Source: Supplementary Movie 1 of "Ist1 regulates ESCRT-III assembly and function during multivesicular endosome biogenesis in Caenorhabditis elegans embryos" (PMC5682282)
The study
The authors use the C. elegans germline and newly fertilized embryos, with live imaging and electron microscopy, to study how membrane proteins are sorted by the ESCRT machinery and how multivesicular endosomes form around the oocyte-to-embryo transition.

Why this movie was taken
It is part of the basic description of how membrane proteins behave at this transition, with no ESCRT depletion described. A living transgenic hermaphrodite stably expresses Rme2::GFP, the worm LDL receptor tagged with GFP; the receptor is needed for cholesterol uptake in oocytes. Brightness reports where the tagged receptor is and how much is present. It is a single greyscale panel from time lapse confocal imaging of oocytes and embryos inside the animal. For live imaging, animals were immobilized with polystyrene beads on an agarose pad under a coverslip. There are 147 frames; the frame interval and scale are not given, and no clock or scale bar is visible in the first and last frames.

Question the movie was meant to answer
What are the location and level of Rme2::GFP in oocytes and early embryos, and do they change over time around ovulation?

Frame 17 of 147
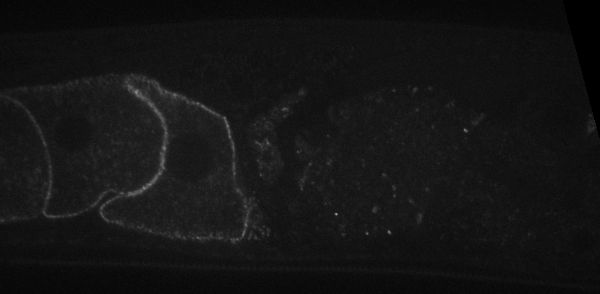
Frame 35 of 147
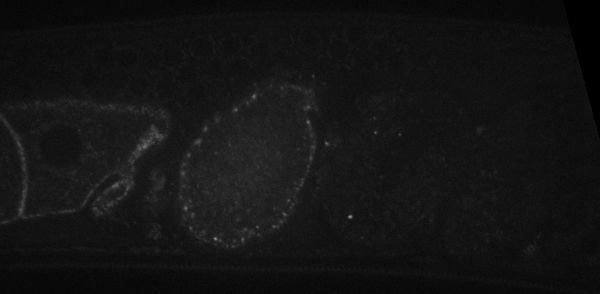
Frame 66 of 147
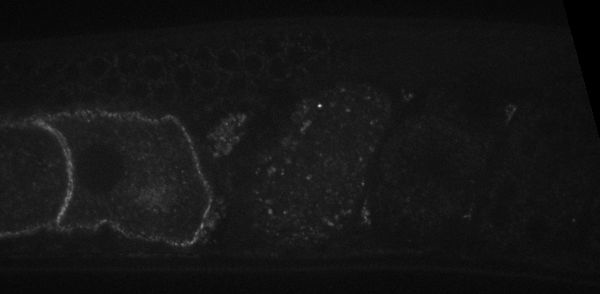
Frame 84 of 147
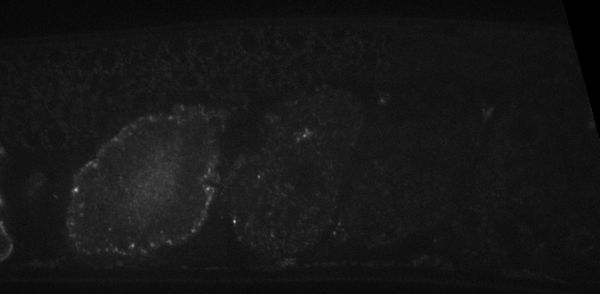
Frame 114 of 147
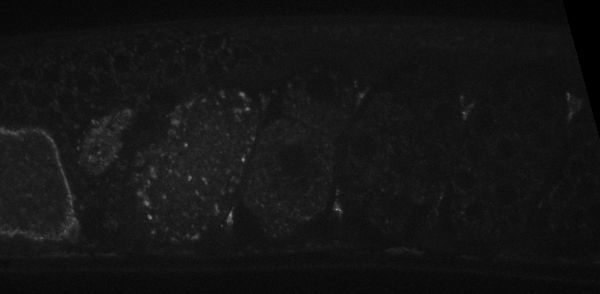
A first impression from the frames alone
Surface receptor leaves in two separate phases, with a late, abrupt and repeated second step. Seen: after the cortical beads have become large internal puncta, a thin, smooth Rme2::GFP line still encloses each cell. It is lost within one or two frames, about 18-19 frames after the cell was first seen free, in both embryos. In the first cell it survives longest on the uterine-facing side (frame 52), and in the second that side is still visible at frame 101. The neighbouring oocyte outline persists across both losses. Known: surface remodelling, cortical granule exocytosis and endocytosis in newly fertilized C. elegans embryos are coupled to meiotic progression. Inference: two receptor pools may exist, one cleared at ovulation and one held until a later cell-cycle cue. Alternatively, the line could be delivered to the surface by cortical granule exocytosis and then taken up, or it could lie in the extracellular coat rather than the plasma membrane.

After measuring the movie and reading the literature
Last surface yolk receptor disappears abruptly after ovulation
In both worm eggs that could be followed, a thin surface layer of yolk receptor stayed for about 18-19 movie frames after ovulation and then disappeared within one to two frames; why it goes was not tested.

What could not be tested comes first. Rme2 was never imaged with chromosomes, granules or a membrane marker, and nothing blocked endocytosis. Stage and mechanism below are inferences; the disappearance is measured.

Worm oocytes carry the yolk receptor Rme2 on their surface and remove it after ovulation. The source paper says only that it is internalized and degraded rapidly. The movie shows more. At ovulation the receptor gathers into cortical beads that become internal puncta, yet a thin smooth line still surrounds the cell. In 2 of 2 embryos followed, in one animal, the line persists about 18-19 frames after entry into the spermatheca and goes within one to two frames: partial at 52 and 101, absent at 53 and 102.

Focus was the main worry, because the image dims at frame 49. The neighbouring oocyte outline dims equally, so line divided by oocyte holds at 0.56-0.69 through frame 51, then falls to 0.40 and 0.13 as the oocyte sharpens. Embryo 2 falls from 0.51 to 0.31 and 0.19 with the oocyte steady, after a mild earlier decline. Final contrast matches displaced-band nulls, though puncta on the edge raise it at frame 56.

By eye the lower-left side clears first and the uterine-facing side is among the last in both embryos. Sector measurements do not confirm a sweep, so I do not claim one.

Timing is scaled from ovulation to pronuclear meeting. Loss falls at about 0.41 in both embryos. In one Cav1 embryo the surface ring forms at about 0.43-0.45, with chromosomes separating, and is retrieved at about 0.55-0.58. Granule exocytosis at anaphase I is established. Last surface Rme2 probably leaves near granule fusion and before Cav1 retrieval, but this compares different animals with landmarks read by eye.

Endocytosis is the likeliest mechanism, at modest confidence. Puncta did not rise consistently at the loss, which counts against it, although a thin line may be too dim to detect. Dilution by granule membrane and loss or quenching in the opening space remain possible; the gap index supports such a space in embryo 2 only. Delivery by granule fusion is unlikely because the line is there earlier. Two receptor pools are not needed.

The nearest opened paper already reports RME-2 entering endosomes around fertilization and being degraded. What is left as new is the residual surface line and its abrupt loss. Key older papers were not opened, so priority is uncertain. The decisive test is Rme2, Cav1 and histone imaged together in volume.

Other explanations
Focus or brightness change as the whole cause: under 5%. Oocyte outline stable or sharpening at both losses; it does explain the frame-49 step.
Line delivered by granule fusion, then taken up: about 5%. Line already present at frames 37-40 and 88-90, before the inferred fusion time.
Outer-coat signal, shedding, or quenching of external GFP in the space that opens: about 18%. For: a gap appears by eye as the line goes, and puncta show no step. Against: Rme2 is a membrane receptor and no fluorescent shell remains. Untested.
Dilution by added granule membrane: about 17%. For: inferred timing. Against: needs more than a threefold fall relative to the oocyte. Untested, no membrane marker.
Two molecularly distinct receptor pools: not tested and not needed; one pool with incomplete early uptake and a later burst fits equally well.

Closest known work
Nearest opened: PMC10817901 (passages). GFP-tagged RME-2 accumulates in endosomes of maturing oocytes just before fertilization and goes to lysosomes; CAV-1 and CHS-1 are cleared too. Same: early internalization and degradation of RME-2. Left as new: a residual surface line and its abrupt late loss, not in the passages read; its Supplementary Fig. 2 (the RME-2 images) was not seen.
PMC13042291 (passages): EGG-1/2 endocytosed and CHS-1 internalized after fertilization. Same class of event, other proteins.
PMC13245919 (passages): exocytosis of cortical granules at anaphase I. Timing cue only.
PMC7520124 (abstract opening only, checks, not opened): CAV-1::GFP in cortical granules.
Sato 2008 and 2014, Maruyama 2007 and Bembenek 2007 are leads from memory, not opened, and could contain this.

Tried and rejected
First polar tracing followed puncta, not the line. Unmasked ridge trace could not separate line from puncta after loss. Whole-contour trace unreliable in embryo 2, and its sectors do not confirm a sweep. Gap index does not show the embryo 1 gap seen by eye. Puncta intensity gave no consistent step. Cav1 rim variability too noisy for staging. No clear direction in Cav1 ring formation at frames 98-101 of Movie 2.

